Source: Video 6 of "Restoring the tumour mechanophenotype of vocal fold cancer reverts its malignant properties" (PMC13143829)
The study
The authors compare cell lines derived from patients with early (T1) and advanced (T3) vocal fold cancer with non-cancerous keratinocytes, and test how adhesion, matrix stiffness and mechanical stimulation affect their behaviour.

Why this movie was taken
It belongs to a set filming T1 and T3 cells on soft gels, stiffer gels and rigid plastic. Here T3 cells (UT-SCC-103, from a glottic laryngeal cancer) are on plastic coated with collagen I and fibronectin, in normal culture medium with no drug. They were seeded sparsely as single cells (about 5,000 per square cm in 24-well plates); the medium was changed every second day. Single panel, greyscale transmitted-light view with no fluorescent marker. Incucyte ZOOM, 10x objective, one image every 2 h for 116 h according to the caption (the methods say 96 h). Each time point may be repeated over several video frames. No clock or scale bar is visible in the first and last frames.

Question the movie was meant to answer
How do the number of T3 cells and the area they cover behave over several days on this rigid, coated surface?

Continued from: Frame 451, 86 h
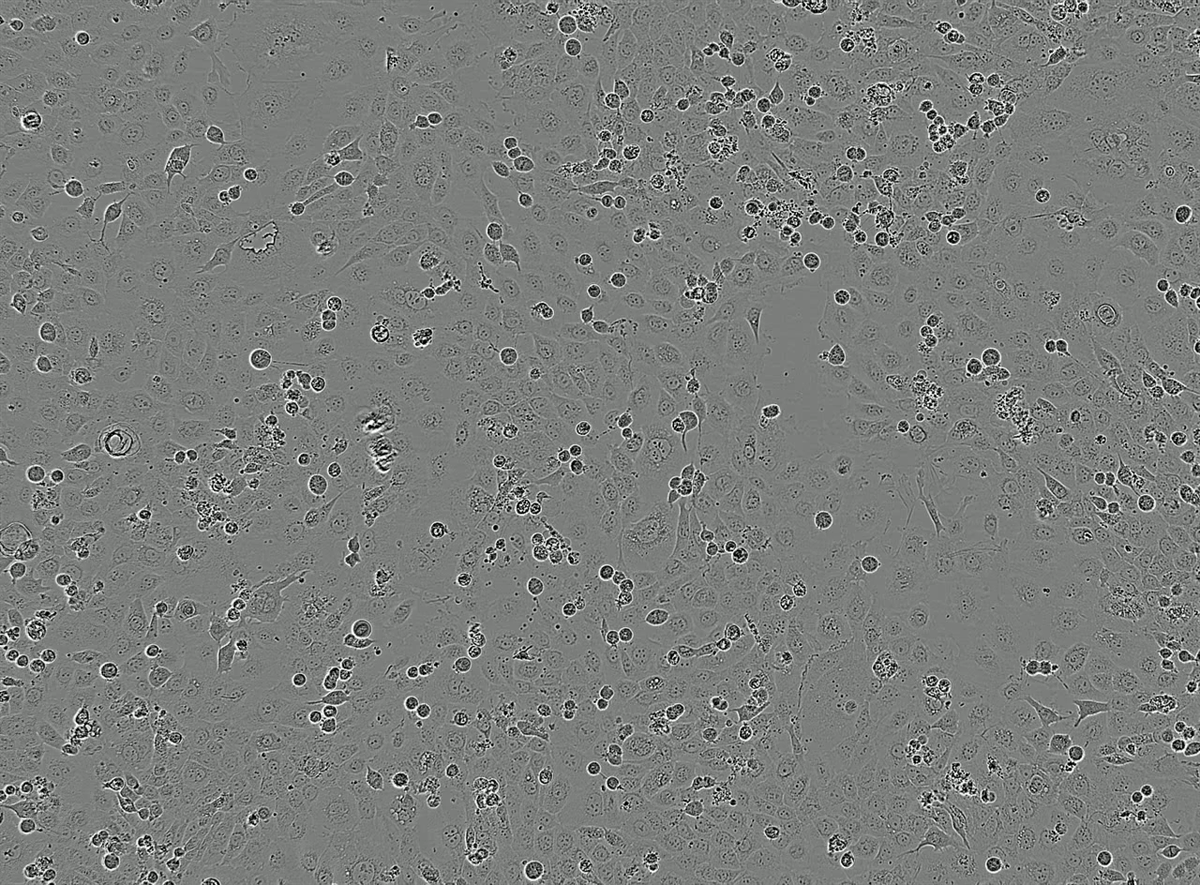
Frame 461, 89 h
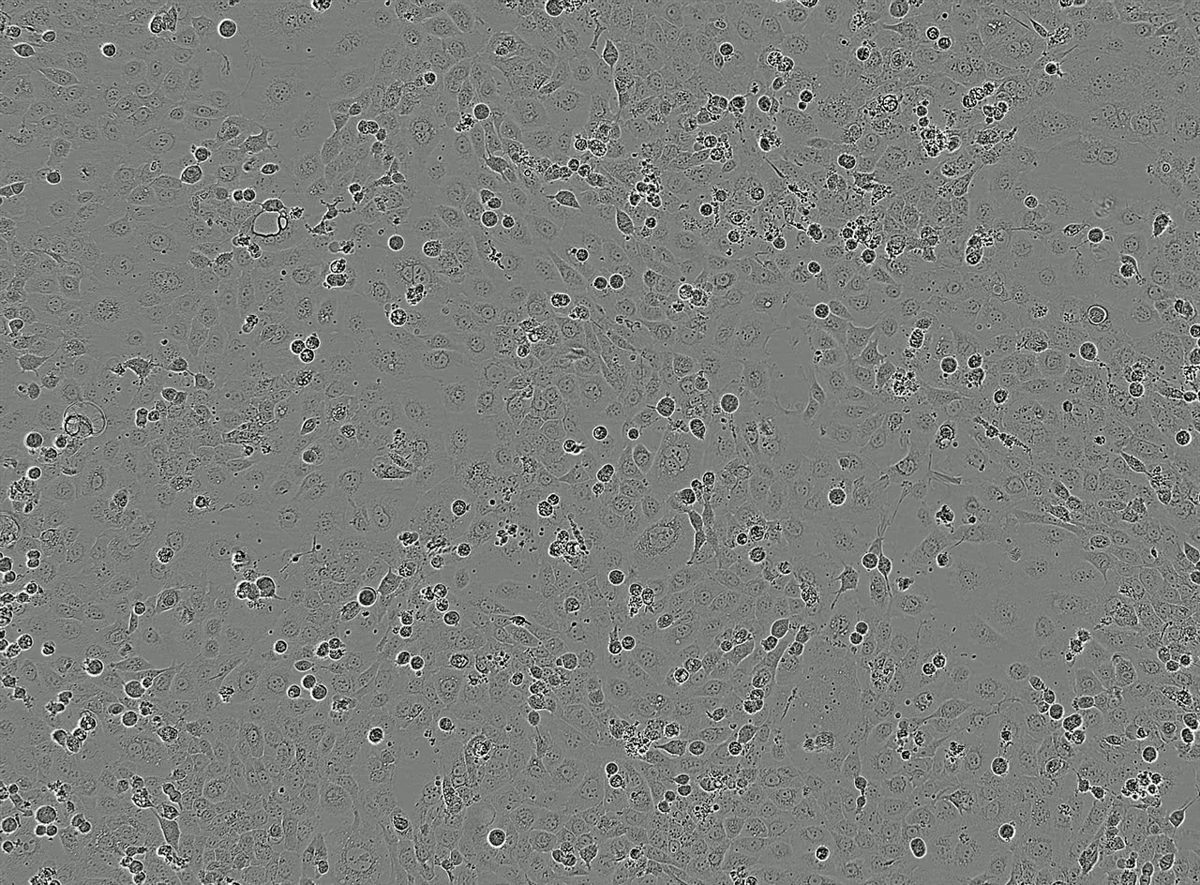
The T3 sheet nearly closes the central-right gap by converging from both sides. The two giant cells at its left shift toward it while the vacuolated cell and debris on the right move the other way, and flat cells now occupy much of the bare corridor, leaving only a small pocket. Two hours is too short for division alone to fill it, so crawling and spreading of coupled cells probably dominate.

The sheet also keeps flowing downward, by close to one cell width at the centre and right. Left-hand cells seem to move upward, but marks fixed to the vessel shift up further in the same interval, so this is image offset; those cells lag behind the centre rather than reverse.

On the left, an angular, retracted cell is replaced by a tight rounded cluster with a short tail, through mitotic rounding or detachment. Two folded, refractile bodies nearby also disappear, probably shed or flattened. The crumpled upper-left vacuole is smooth again, so such shape changes are reversible. Rounded cells and debris persist in the upper-central sheet, so turnover continues.

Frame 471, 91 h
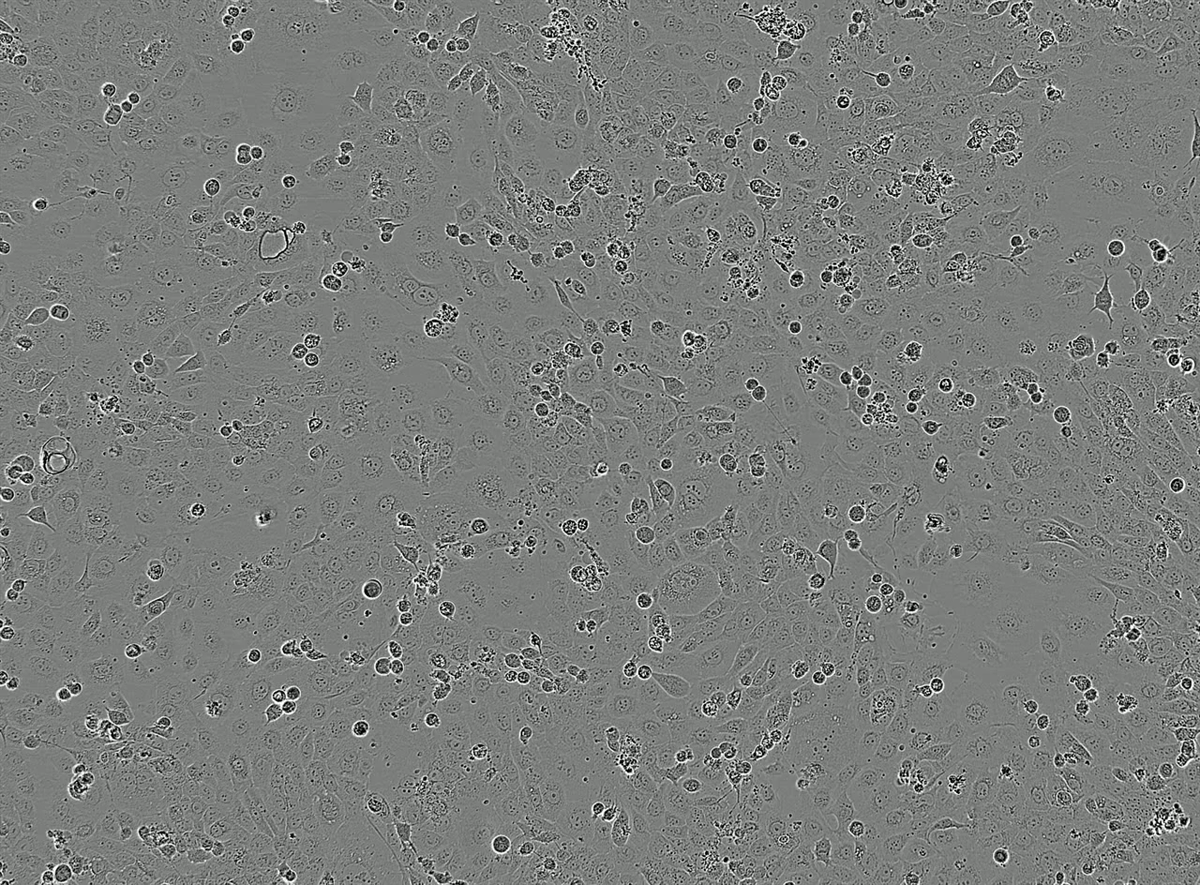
The T3 cells have almost sealed the central-right pocket, still by converging on it. The two giant cells on its left move further right, the debris-bearing cells on its right move left, and flat cells now cover nearly all the ground between them. Much of the sheet also continues to flow downward, the central cells most and the upper-left vacuolated cell about half as far, so tissue shears as it moves.

Beside the pocket, angular, retracted cells are replaced by a tight group of four rounded cells, possibly daughters of two divisions, or cells detaching. A new rounded doublet on its left keeps a long thin tether, probably a retraction fibre that still holds it to the matrix.

Toward the far right, star-shaped cells stand out as their bodies contract, so local retraction continues. Debris persists in the upper-central sheet, so near-complete coverage has not stopped turnover.

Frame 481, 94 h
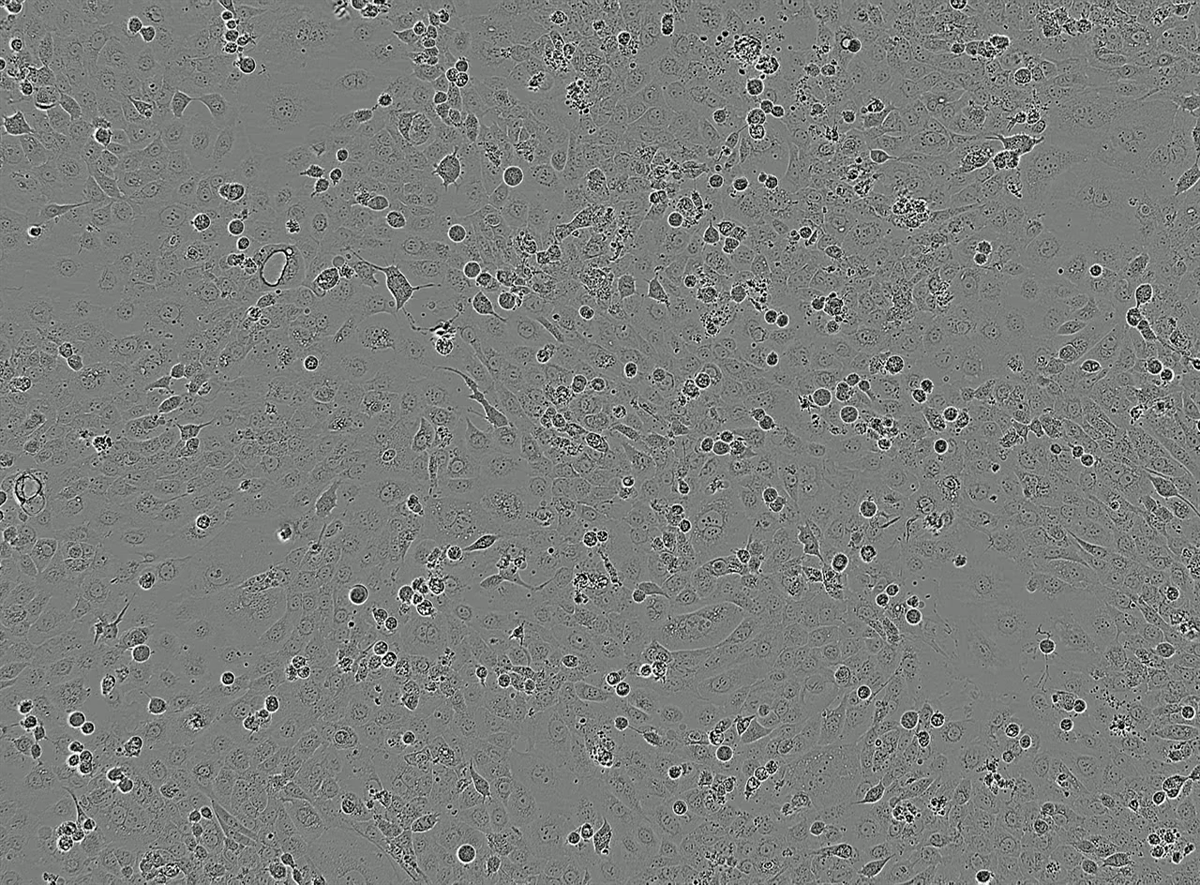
The T3 cells complete the seal at the central-right pocket: the two giant cells on its left move further right, cells above and to its right shift left, and flat cells now span nearly all the ground between. The sheet as a whole keeps flowing downward over the plate, by about half a cell width, and convergence is superimposed on that flow.

Rounding is frequent around the seam. A flat cell beside debris has become a large smooth sphere, probably entering mitosis, and a large sphere higher up seems to be replaced by two smaller ones, as expected of division. Two angular cells left of the seam give way to a tight rounded group. The earlier doublet has lost its tether but has not respread, so division or detachment remains possible.

Retraction continues elsewhere: left of centre, flat cells contract into star and spindle shapes, probably as adhesions yield to contractile tension. The star-shaped cells at far right are no longer evident, having respread, rounded or detached. Debris persists, so turnover continues.

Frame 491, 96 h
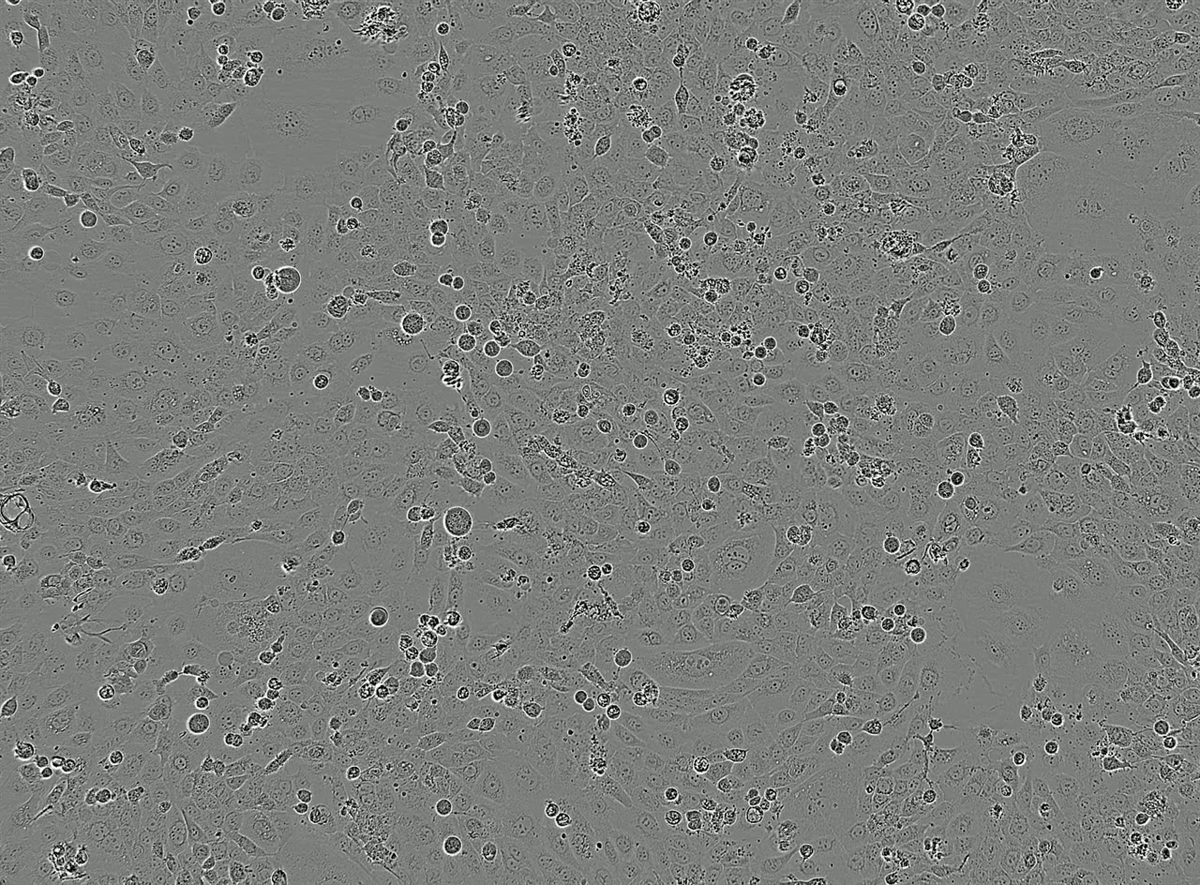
The T3 sheet stays nearly confluent, and its cells now round up and flow together rather than fill gaps. The whole sheet moves downward faster than before, by about one cell width at the centre in two hours and less at the sides, while the plate itself stays in place; full coverage has therefore not halted collective movement.

Below and left of centre, a flat cell appears to have become a very large smooth sphere, probably a big, possibly polyploid cell entering mitosis, although detachment would look similar. The star-shaped and long spindle-shaped cells left of centre are gone, with rounded cells near their expected positions. Some retraction that I put down to yielding adhesions at 94 h may therefore have been early rounding, before division or detachment.

The long-lived upper-left vacuolated cell has lost its wide ring, and a smaller smooth sphere lies in its place. Its vacuole has probably emptied or collapsed, but the cell's fate is open; the left-edge vacuolated cell persists.

The sheet also shears: the rounder giant cell near the seam moves right while the elongated one below lengthens leftward. Debris persists throughout.

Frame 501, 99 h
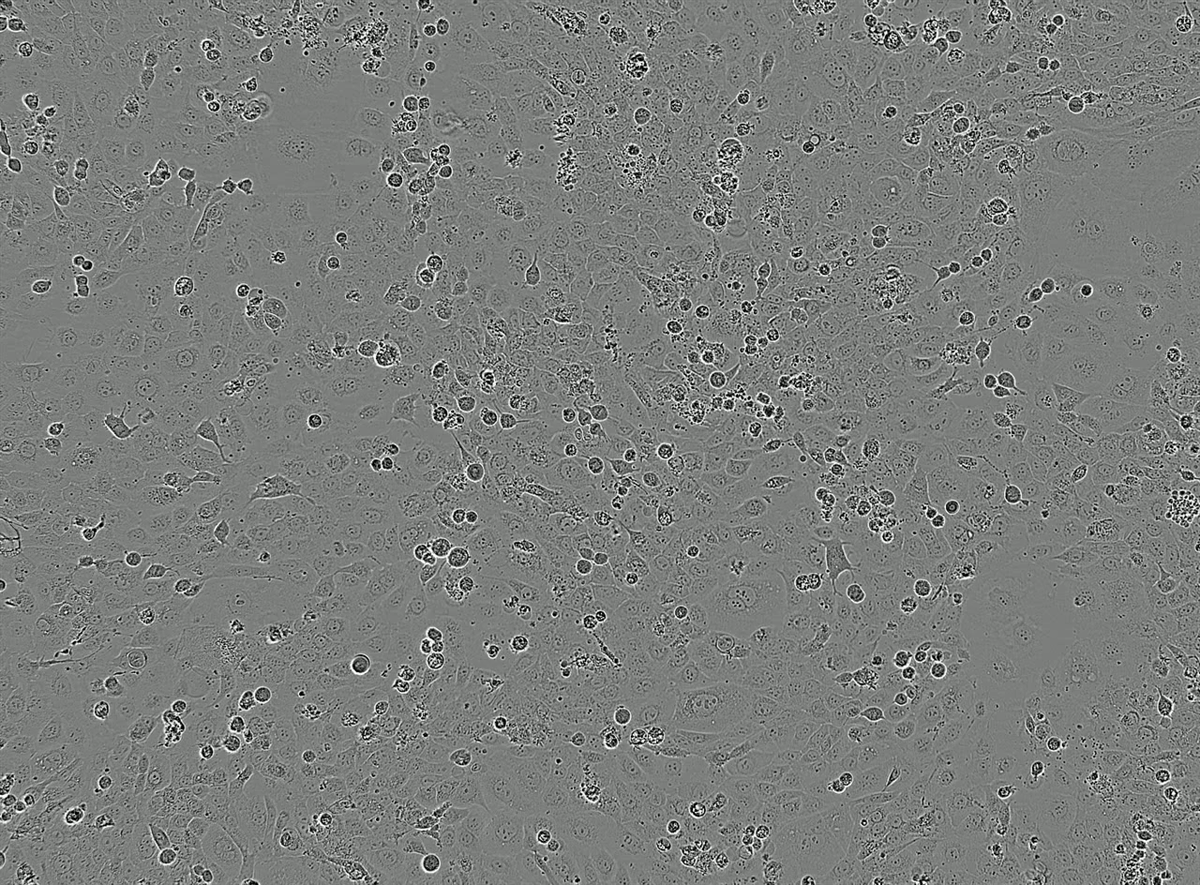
The T3 sheet stays almost fully spread, while individual cells keep rounding, probably dividing, and retracting within it. The very large sphere below and left of centre is gone. Near its expected position lies a cluster of smaller rounded cells, which fits mitosis better than simple detachment. Two or three of these may be its daughters, so a multipolar division of a polyploid cell is possible, but neighbours crowd too closely to assign parentage. Multipolar mitoses are known from other head and neck tumour cell lines (PMC2376110). Another large sphere, higher on the left, also gives way to smaller bodies, by division or fragmentation.

Retraction appears at new sites: star-shaped cells contract on the left and to the right of the giant cells, and several rounded cells near the centre carry long tails, probably adhesions that have yet to release. The elongated giant cell shortens again, so its earlier lengthening was reversible deformation. The left-edge vacuolated cell is now only crumpled threads at the margin, through collapse or leaving view. Debris persists, and the whole sheet again flows downward by about a cell width, most slowly at far right.

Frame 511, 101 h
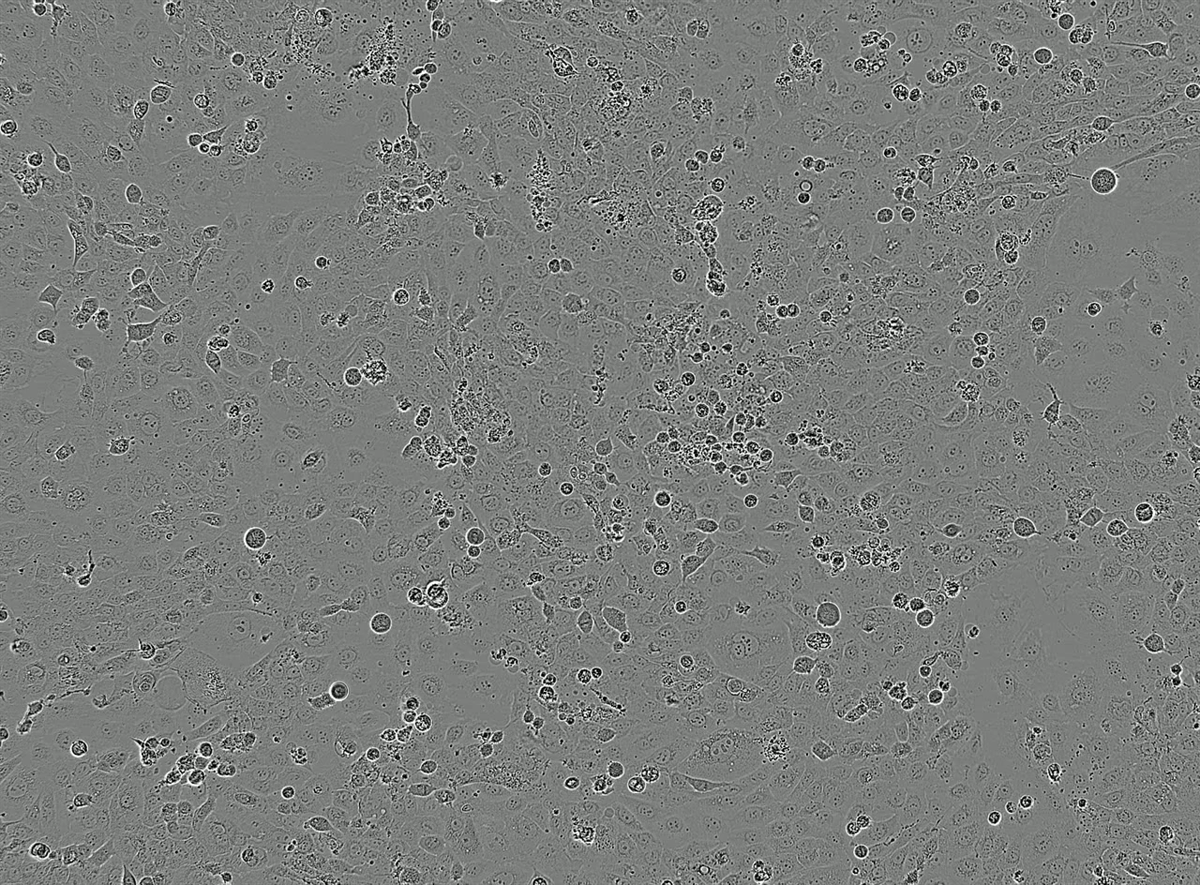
The T3 sheet stays almost fully spread, and cells within it keep rounding, probably to divide. The star-shaped cell right of the giant cells, and another on the left, are replaced near their expected positions by large smooth spheres. Some contraction I called retraction at 99 h was therefore probably early rounding. At upper right, a very large flat cell gives way to a large sphere beside a long, thin process, as expected of a giant, possibly polyploid cell entering mitosis, though detachment would look similar.

New star-shaped cells appear at upper left and far right, so contraction recurs at fresh sites. Rounded cells also crowd more densely around the central debris, through division, death or gathering by flow. A granular, blebbed body now lies at the right end of the elongated giant cell, probably a newly dying cell.

The sheet again flows downward by about a cell width at the centre and less at far right, while the plate stays still; coupled cells slide past slower neighbours as a shearing layer.

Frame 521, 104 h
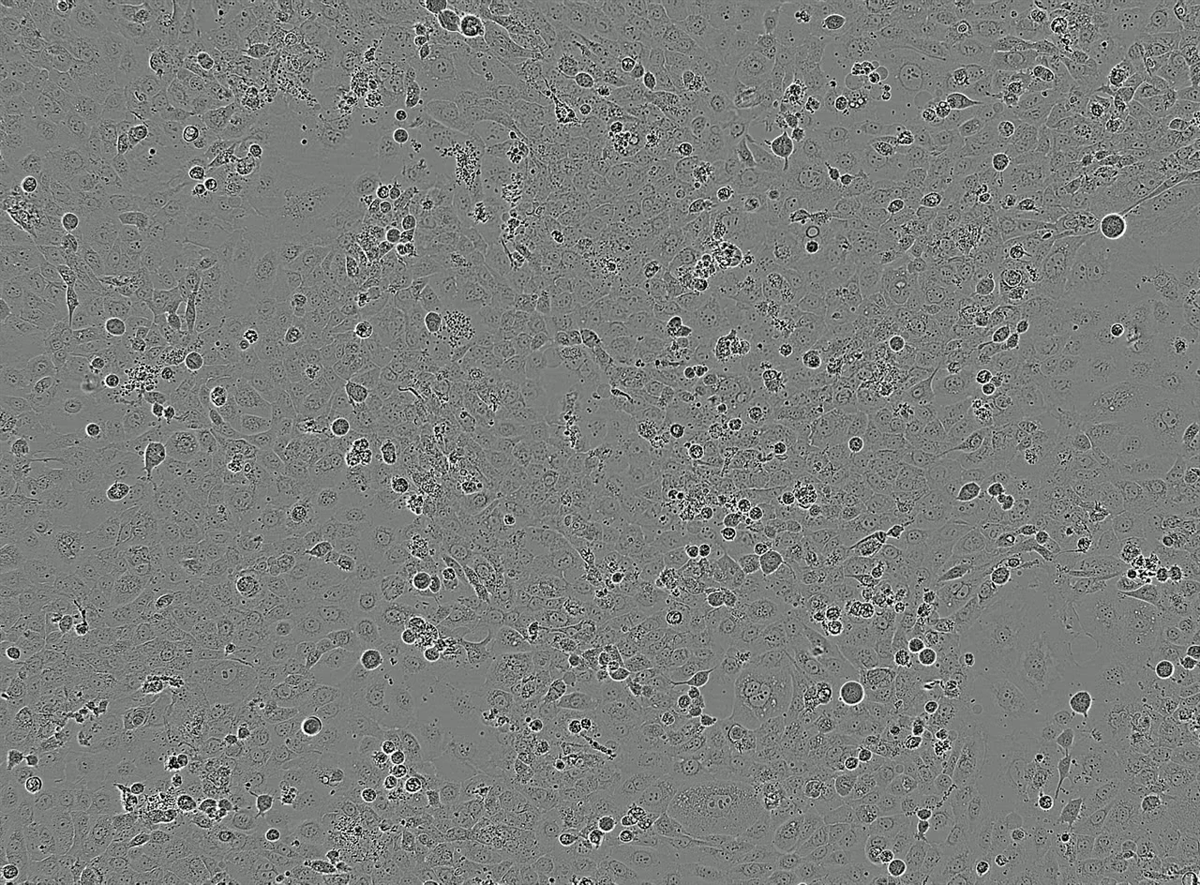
The T3 sheet stays nearly confluent but is stretched across its middle. Cells and a string of debris left of centre move leftward while the round giant cell and a large sphere beside it move right, and a small smooth patch, bare or very thinly covered, opens above the debris string. Opposing sideways movement points to traction between coupled cells, reversing the earlier convergence; it is added to a continuing downward flow of the sheet over the plate.

Rounding does not always lead to division. On the left, a star-shaped cell seems to be replaced by a granular cluster, as are rounded cells at far right, which suggests death. A compact granular patch near the upper centre, where flat cells lay, probably marks another dying cell.

The upper-right giant sphere remains undivided beside its long process, consistent with prolonged mitosis or detachment. Fewer rounded cells now crowd the central debris; some have probably respread, dispersed or detached.

